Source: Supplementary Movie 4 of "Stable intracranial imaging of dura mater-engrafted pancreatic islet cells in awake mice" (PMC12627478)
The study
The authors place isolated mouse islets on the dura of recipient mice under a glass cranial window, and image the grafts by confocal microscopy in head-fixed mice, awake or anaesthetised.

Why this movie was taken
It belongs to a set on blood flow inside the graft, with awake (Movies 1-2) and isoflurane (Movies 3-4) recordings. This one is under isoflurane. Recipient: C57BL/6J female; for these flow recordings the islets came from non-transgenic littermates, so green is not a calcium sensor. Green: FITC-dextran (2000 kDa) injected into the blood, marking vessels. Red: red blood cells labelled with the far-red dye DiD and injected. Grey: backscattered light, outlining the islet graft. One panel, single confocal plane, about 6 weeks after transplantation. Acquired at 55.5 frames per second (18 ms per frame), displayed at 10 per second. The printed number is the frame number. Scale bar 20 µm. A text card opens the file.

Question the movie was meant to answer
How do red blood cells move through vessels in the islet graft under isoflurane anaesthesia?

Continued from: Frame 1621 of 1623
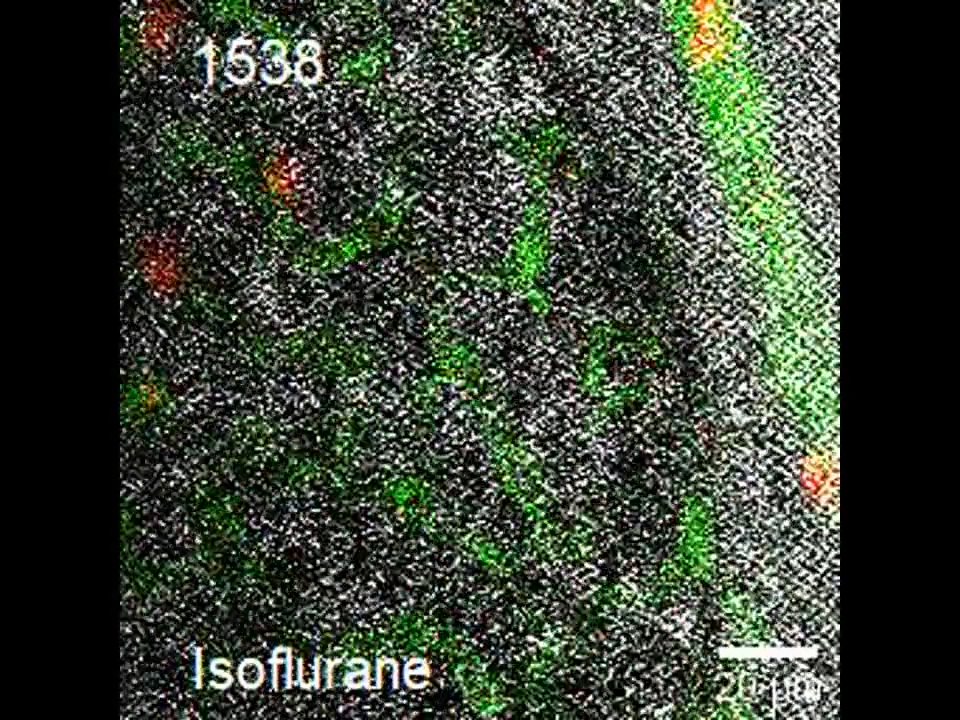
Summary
Host blood reaches this islet graft through an open capillary network, as the blood-injected FITC-dextran and DiD-labelled red cells show. Capillary lumens of about 4 to 8 µm wind between unlabelled areas that are probably endocrine cells, and a vessel of about 13 µm runs beside the graft. In other islets, such close contact lets beta cells sense glucose and release insulin into blood. Frames 1 to 81 give only the title card, and the graft appears by frame 85. For the following 27.6 s (counter 2 to 1538), labelled cells kept renewing in capillaries on the core and edge sides and in the wider vessel. Lumens kept the same layout and calibre with no lasting block. The graft also jerked about 2 to 4 µm toward the margin and back some 40 times, every 0.68 s (about 90 per minute), largest near 1049 and 1085. This is probably breathing, being far too slow for the heartbeat. Labelled-cell numbers varied no more than chance spacing of sparse cells predicts.

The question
Largely answered. Under isoflurane, red cells cross the graft continuously, singly or in short files, and in each of several vessels in one consistent direction. They run down the branching capillary's stem, through its fork and along the core-side arm at about 0.3 mm/s (for example 203 to 209). They leave the arch's crest along both limbs, at about 0.3 to 0.5 mm/s and perhaps faster in the edge-side limb (476 to 479, 1010 to 1013). They enter from the margin through a faint channel at about 0.15 to 0.35 mm/s (5 to 11). A deeper capillary runs toward the margin (1517 to 1523). In the wider vessel, cells advance about 90 to 100 µm every 54 ms, roughly 1.8 mm/s, from the level of the marginal fork toward that of the branching stem, opposite to the faint channel beside it. Speeds compare frames 54 ms apart, so they are approximate, and directions in some capillaries, including the marginal fork, stay unresolved. The awake recordings show a different field, so they do not isolate an isoflurane effect on flow.

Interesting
First, diffuse labelled cells recur near the margin where little dextran is visible (5, 230, 470), and many then sharpen as they travel inward. I am confident of a perfused channel slightly out of focus leading into the graft, but not of its source; a z-stack followed by fast imaging at several depths would find it.

Second, one labelled cell paused on the arch's core-side limb for at least 0.2 s (1298 to 1310), apparently then moving on about 9 µm while cells elsewhere kept moving. The pause is clear, its cause is not: a bend, a narrowing or an unlabelled blood cell ahead could do it. Labelling white cells and pericytes and tracking every frame would test it.

Third, the wider vessel moves cells about five times faster than most capillaries and may feed or drain the graft, or merely pass by it. Its speed and direction are well supported, its connection and type unknown; three-dimensional tracing and smooth-muscle labelling would settle them.

Fourth, slightly fewer labelled cells are seen in the islet during the jerks (about 2.3 per frame against 2.9 overall). The graft probably tilts partly out of the plane, though a brief effect of breathing on flow is possible. The awake recording shows no comparable displacement. Recording respiration alongside fast imaging would separate these.

